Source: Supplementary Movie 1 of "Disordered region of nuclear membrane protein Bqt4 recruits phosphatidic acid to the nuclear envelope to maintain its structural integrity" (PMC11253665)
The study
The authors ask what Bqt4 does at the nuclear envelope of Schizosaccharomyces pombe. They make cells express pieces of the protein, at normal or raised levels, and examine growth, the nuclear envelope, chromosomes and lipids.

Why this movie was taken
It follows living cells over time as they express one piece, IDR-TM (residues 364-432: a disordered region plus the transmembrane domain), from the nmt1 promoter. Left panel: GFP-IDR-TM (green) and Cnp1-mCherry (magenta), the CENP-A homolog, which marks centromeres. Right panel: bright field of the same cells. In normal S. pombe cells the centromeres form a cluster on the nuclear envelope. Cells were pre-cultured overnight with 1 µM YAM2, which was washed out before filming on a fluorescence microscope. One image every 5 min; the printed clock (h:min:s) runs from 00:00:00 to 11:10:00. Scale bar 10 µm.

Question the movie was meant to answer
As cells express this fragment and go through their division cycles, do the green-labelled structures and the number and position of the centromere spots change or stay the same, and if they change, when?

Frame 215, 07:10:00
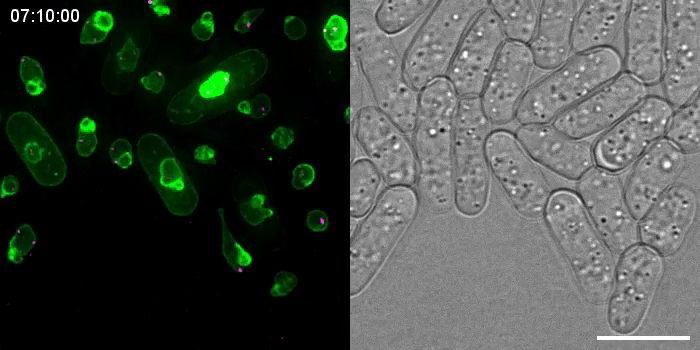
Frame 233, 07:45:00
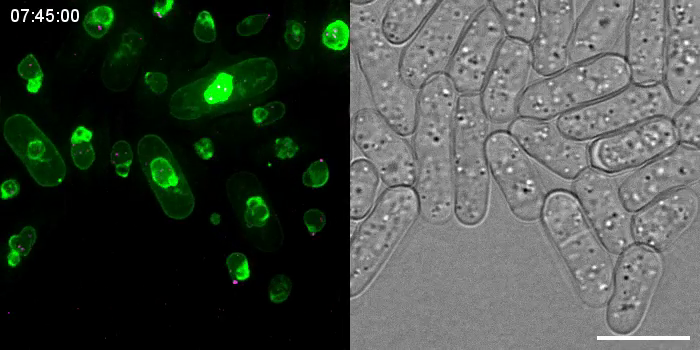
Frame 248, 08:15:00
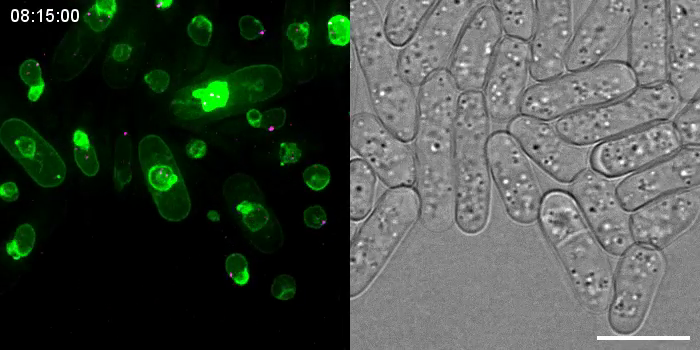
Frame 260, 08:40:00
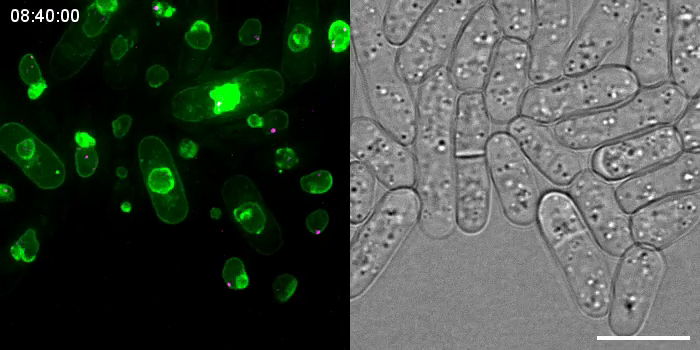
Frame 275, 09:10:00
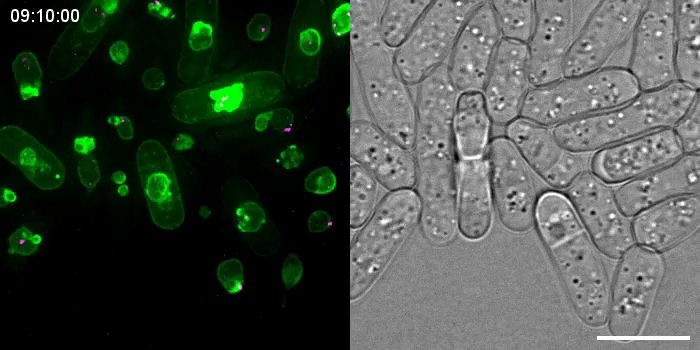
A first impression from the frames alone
All visible centromeres stay with one nuclear body while the spindle axis elongates and a septum cuts the cell. Seen: each nucleus sends out a thin extension (about 5 µm and 10 µm) that breaks or fades, a septum forms, and one compartment keeps only GFP-lined bodies about 1 µm across without clear Cnp1. In the central cell, several dim Cnp1 spots inside the nucleus at 07:40 give way to a bright spot at the rim by 07:55 and at the leading tip at 08:15. Known: normal anaphase sends one centromere set to each pole, and in other fission yeast work centromere contact with the spindle pole body at mitotic entry supports pole insertion. Inference: loosened centromeres may regather at one pole only, so both chromatid sets follow it and the retained nucleus doubles its ploidy. The colony-edge nucleus later keeps one of the strongest Cnp1 spots in the field, which would fit but does not prove this.

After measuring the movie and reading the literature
Overloaded nuclei: visible centromeres go one way
In fission yeast overloaded with a nuclear-membrane protein fragment, scattered centromeres in two dividing cells ended up, as far as can be seen, with one nucleus while the other half of the cell got only small membrane blobs, an outcome the paper already states and pictures.

Fission yeast normally sends one set of centromeres to each end of the dividing nucleus. The first reader saw two cells in which all visible centromeres stayed with one nuclear body. A limit comes first: faint centromere spots are easily lost here. The same measure misses one pole in one of two ordinary first mitoses at 5 of 6 time points, so an empty pole proves little by itself.

With that limit, 2 of 3 scorable late mitoses in this movie end one-sided. The edge cell is the clearer. Its centromeres are scattered until 6:50 and form one bright rim spot from 7:10, while a thin tether grows from the opposite side, snaps near 7:25 and leaves a small body beyond a septum. The retained spot is present at 10 of 10 time points and the other side empty at 10 of 10; the spot is about 1.8 times the clearest normal poles. That fits both chromatid sets going one way, but it is one cell in display-scaled images. The central cell is weaker: two rim clusters at 8:00-8:05, signal in the trailing half until 8:10, no doubling, and no clear centromere signal on either side at some time points. A third cell carries centromere spots at both ends. Doubled ploidy is not shown.

Why one side? Movie 2 labels microtubules instead of centromeres. Two of four late mitoses end one-sided. Both of these begin with a V- or wedge-shaped spindle and need about half an hour before a rod leaves the nucleus; all four mitoses that end two-sided, two first and two late, show a dot or straight rod. A single tether at a spindle end lacking an anchored pole body is known from fission yeast mutants, as is failure to insert the daughter pole body. I infer that one pole is poorly seated in the overloaded envelope and that ordinary capture draws kinetochores to the working pole. No pole-body or histone label exists, the count is six, and nothing shows that loosened centromeres are the cause rather than a parallel effect.

The source paper already has the observation. Its text says "the entire chromosome moved to one side", with membrane extrusion along the spindle, and Figure 3C shows what appears to be the central cell itself through septum and collapse. Supplementary Figure S6 shows no mitosis. What I did not find in print is the link between the V-shaped start and the one-sided outcome, a small lead to test with a pole-body marker.

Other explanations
1. The second centromere set is present but dim or out of focus (about 0.2, raised). For: the same measure loses a pole at 5 of 6 time points in 1 of 2 ordinary mitoses and the central cell's kept side at 4 of 11. Against: the edge lost side is 0 at 10 of 10 while the retained spot is about 1.8 times a normal pole, and the lost side holds only a small green body.
2. Excess membrane makes the nucleus lag mechanically with both poles inserted (about 0.15). For: strong overgrowth. Against: in the edge cell the overgrown membrane stays with the centromeres and the tether is at the other end.
3. Attachment or cohesion errors on a normal bipolar spindle (about 0.15). For: declustered centromeres, trailing spots in the central cell. Against: three chromosomes must err together; V-shaped start in the one-sided cells.
4. Remaining about 0.05: other. Regathering itself needs no new process: capture by spindle microtubules and poleward movement would do it (established knowledge).

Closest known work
Nearest: PMC11253665 (source, opened): same outcome, same movie, apparently the same central cell; attributed to envelope overgrowth. Left as new: only the V-shaped start of the one-sided spindles and the pole-insertion reading.
PMC1993828 (opened in passages): single tether at a spindle end without an anchored pole body in cut11-2, msd1 null, mia1 overexpression and laser-cut cells; also tethers on ned1 overexpression. Same shape; no Bqt4, no centromere tracking.
PMC5981266 (opened in passages): review; cut11, cut12 and brr6 mutants fail to insert the daughter pole body; centromere contact aids insertion in meiosis. No membrane overload.
PMC4813296 (opened in passages): fatty-acid synthase inhibition gives cut cells and large-and-small daughters; opposite lipid change.
PMC12090705 (opened in passages): budding yeast Nem1 depletion, excess envelope, lagging rDNA.
PMC4728079 (opened in passages): lipin control of envelope growth; no one-sided centromeres in passages read.
The ned1-1 paper (source ref 40) was not opened; the source says its phenotypes are similar.

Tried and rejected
My earlier statement that the measure shows both poles in normal mitoses at most time points did not survive a fixed-box check: it misses one pole of cell P at 5 of 6. Doubled ploidy: not shown. Before/after total in the edge nucleus: unusable, dim declustered spots fall below threshold. Cnp1 in small bodies: bleed-level only. One-sidedness as the rule: rejected, 2 of 3 scorable cells in Movie 1 and 2 of 4 late mitoses in Movie 2. Far-left (9:15-9:50) and lower-right (9:00-10:00) cells too dim to score. Searches 19-21, 24-26 and 31-33 gave no paper reporting pole-insertion failure under Bqt4 overload.

